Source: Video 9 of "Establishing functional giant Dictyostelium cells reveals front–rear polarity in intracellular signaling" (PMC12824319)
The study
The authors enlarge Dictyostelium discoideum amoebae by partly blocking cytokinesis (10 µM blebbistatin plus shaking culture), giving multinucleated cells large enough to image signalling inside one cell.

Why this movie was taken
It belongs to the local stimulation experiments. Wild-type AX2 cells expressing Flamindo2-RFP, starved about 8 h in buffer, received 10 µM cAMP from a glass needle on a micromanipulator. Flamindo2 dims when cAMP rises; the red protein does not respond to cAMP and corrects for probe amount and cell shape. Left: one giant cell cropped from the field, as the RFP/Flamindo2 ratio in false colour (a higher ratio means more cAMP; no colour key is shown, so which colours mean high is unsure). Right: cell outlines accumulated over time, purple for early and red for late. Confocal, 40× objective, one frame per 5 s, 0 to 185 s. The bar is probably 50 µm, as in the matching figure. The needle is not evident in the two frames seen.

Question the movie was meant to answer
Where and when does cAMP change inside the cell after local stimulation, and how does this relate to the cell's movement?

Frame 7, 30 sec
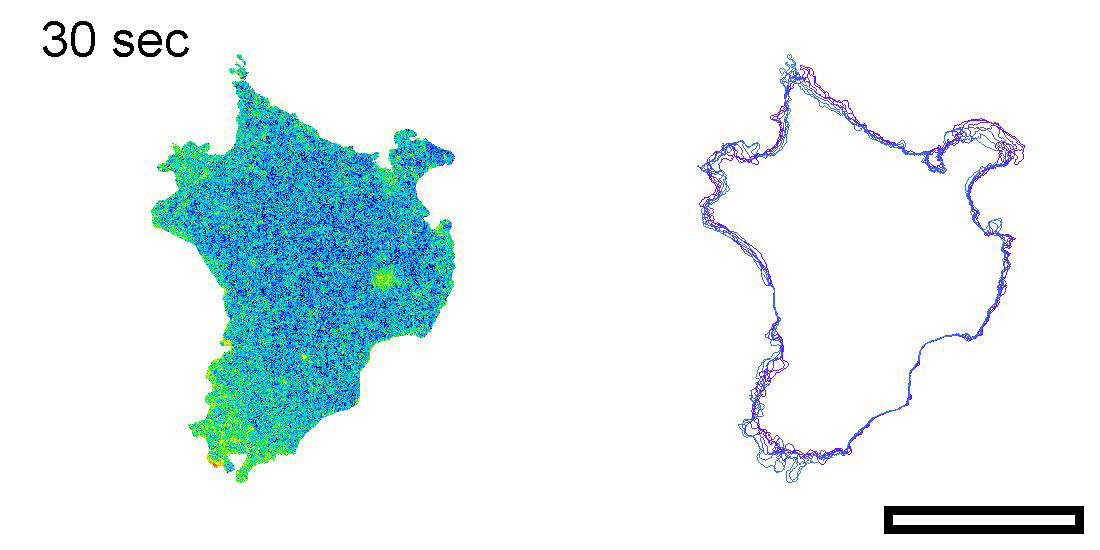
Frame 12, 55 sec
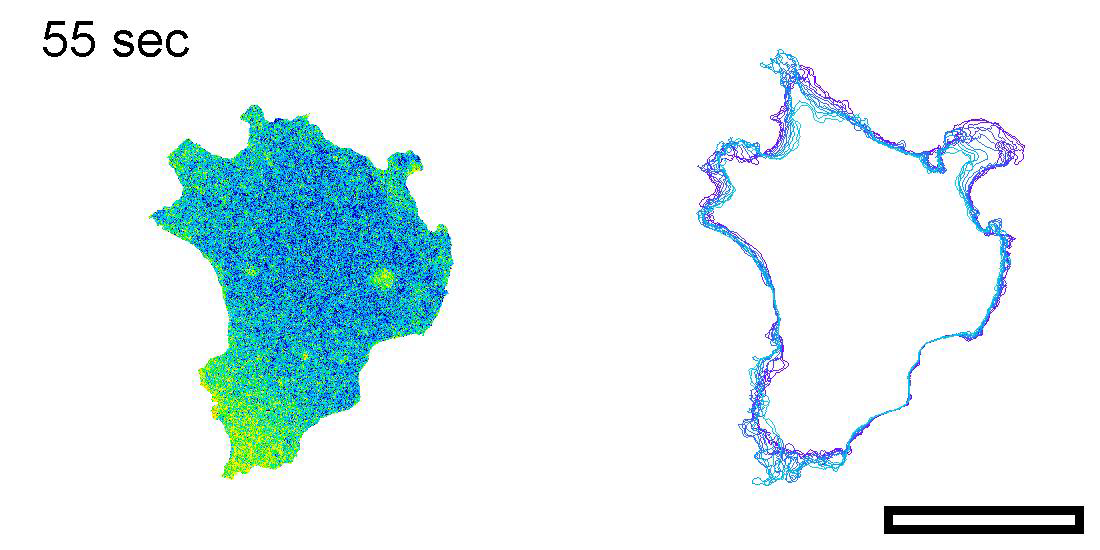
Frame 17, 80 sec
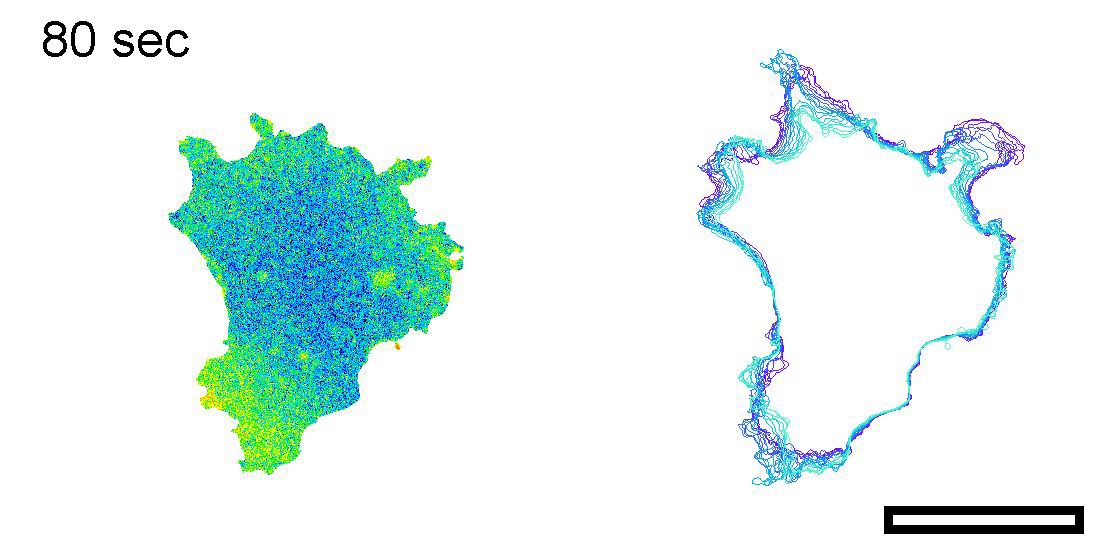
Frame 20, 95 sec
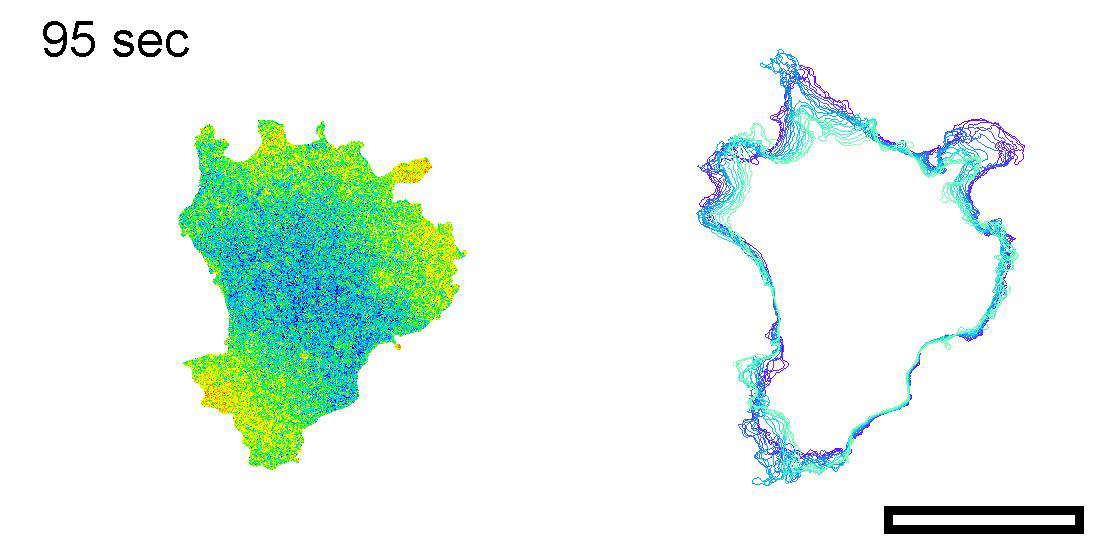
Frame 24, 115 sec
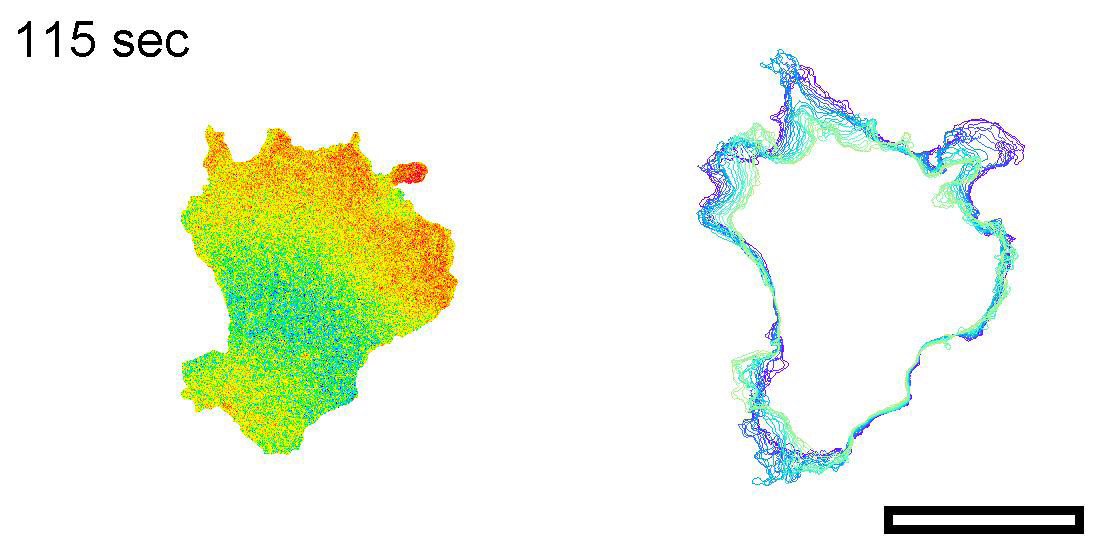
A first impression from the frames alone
The lower lobe may respond twice: an early local rise that stalls or sags, then a short second rise borrowed from the body. Seen: the lobe leads from about 30 to 95 s, then looks level or slightly lower at 115-125 s while the opposite side surges. It rises again to about 145 s and is the first part to fall. Inference: the lobe may already be adapted when the surge comes, so it acts as a sink fed by cAMP diffusing from active membrane elsewhere. This could explain why its second rise is late, weak and brief. It would mean one continuous cytoplasm holding excitable and refractory membrane at once.

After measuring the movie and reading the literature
Needle-side lobe pauses, then joins the cAMP surge
In one giant amoeba the corner nearest a cAMP needle gained cAMP first, paused for about ten seconds, and rose again to one shared peak; the restart began while the cytoplasm toward the rest of the cell still held less cAMP, so only the later part of that rise could have been fed by the rest of the cell.

What could not be tested comes first. Nothing here reports receptor, G-protein or cyclase activity, pulse times are not given, and the colours are uncalibrated. The evidence is one cell, one event; Video 8 is the same recording. None of three other recordings repeats it, but they cover at most two further cells and only one has a needle.

The lower-left lobe faces the needle. The first reader proposed that it responds, stalls or sags, then is refilled by the rest of the cell because its membrane is already adapted.

The early response is seen. The middle of the lobe climbs from 35 s while the cell centre stays low. It pauses at 100-110 s, or to 115 s on a second colour scale, and restarts. The pause is local: all 6 of 22 tiles with a falling hue lie in the left part of the lobe, near a contaminated edge, and the right part never pauses. A similar pause occurs at 55-70 s. There is one peak, at 140-145 s.

Refilling predicts that cAMP runs downhill into the lobe when the second rise starts. It does not. At 110-125 s the lobe middle rises by 4 to 9.5 standard errors while the waist toward the body is lower, on both colour scales and in Video 8. The trough lies between two fronts and fills from both sides. One caution: the corner stays above the lobe middle and could feed it from within the lobe.

After about 130 s the gradient points inward. Flux across the neck would supply the rise at 130-135 s with an effective diffusion coefficient of about 24-66 square micrometres per second. That overlaps the paper's apparent value, which is itself derived from front speed. Between 55 and 71% of the lobe-middle rise follows 125 s. So late borrowing is plausible and may be the larger part; its start is not borrowed through the waist. Renewed synthesis, steady synthesis with less drainage, or a second outside stimulus could explain the start, and a two-pool fit could not separate models. From 150 s the lobe empties against an inward gradient, so removal there is local.

Figure 4b already circles both sites of increase at 115 s and the lobe-first fall at 160 s. The passages and legends read do not mention the shoulder or the reversal. Adaptation of cAMP synthesis is established. What is left is a modest new instance; a lobe refractory beside excitable membrane is not shown.

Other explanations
1. Adapted lobe refilled by diffusion (first reader). Against: it sits above the waist and is rising at 110-125 s. For: most of the second rise (55-71% of lobe mid) follows 125 s; gradient then inward; lobe falls first. As sole cause about 10%; as a contribution after 130 s about 60%.
2. Relief of drainage: steady lobe synthesis loses less as the waist fills. Fits the timing and needs no new synthesis, only a lobe still active. About 35%; compatible with the best explanation, not separated from it.
3. A second local stimulus: needle pulse or neighbour cAMP. Methods say pulses were delivered, without times. The left neighbour rises from about 115 s (0.39 at 110 s, 0.55 at 140 s), but the cells nearest the needle show no matching stalls. About 25%.
4. Neighbour overlap or masking. All 6 tiles with a negative hue slope lie in the left part of the lobe, and an orange strip lies over the corner at 165 s. Against as sole cause: lobe mid drops to 0.26 when the lobe clears. About 20% for the shoulder.
5. Colour steps or noise. Stall length changes with scale and there is an earlier stall. About 25% for the stall, negligible for the early lead.
Rivals overlap, so the figures do not sum to one.

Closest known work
Nearest: PMC12824319 (source, opened). Same cell, both sites of rise and the lobe-first fall are shown. Left as new: the brief shoulder in the left part of the lobe and the reversal of the lobe-to-body gradient at about 125-130 s.
PMC3795335 (opened, passages): receptor phosphorylation, adaptation of ACA and a refractory state; in the passages read, not two states in one cytoplasm.
PMC10865387 (opened, passages): model of CAR1 desensitisation, ACA and RegA; in the passages read, no map inside a cell.
PMC8942472 (abstract only): electrofused giant Dictyostelium, excitable cortical waves, not cAMP.
PMC4872880 (abstract only): cAMP diffusivity in myocytes.
PMC5391016 (abstract only): phosphodiesterases and cAMP gradients, other cells.

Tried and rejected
Two peaks: rejected, one peak with 0, 40 or 60 px masked.
Sag at 115-125 s: rejected on both scales; flat to 115 s on the level scale only.
Lobe-wide stall: rejected by tiles.
Diffusion from the waist as the start of the second rise: rejected by gradient sign.
Shared step across the field: not found near the needle.
Two-pool model: fits with a constant, stopped or decaying source were equally good and hit limits (RMSE 0.188-0.194 level; 0.020-0.024 hue); no answer.
Repeat: Video 11 tip has humps near 215 s (about 0.57) and 500 s (0.64), but the tip leads in the second. Videos 4 and 5 show one main peak per region, with noisy early bumps at the bottom edge of Video 4.
First registration was ambiguous and was replaced.
Correction to my first draft: I had counted Videos 4 and 5 as independent; they are the same cell.

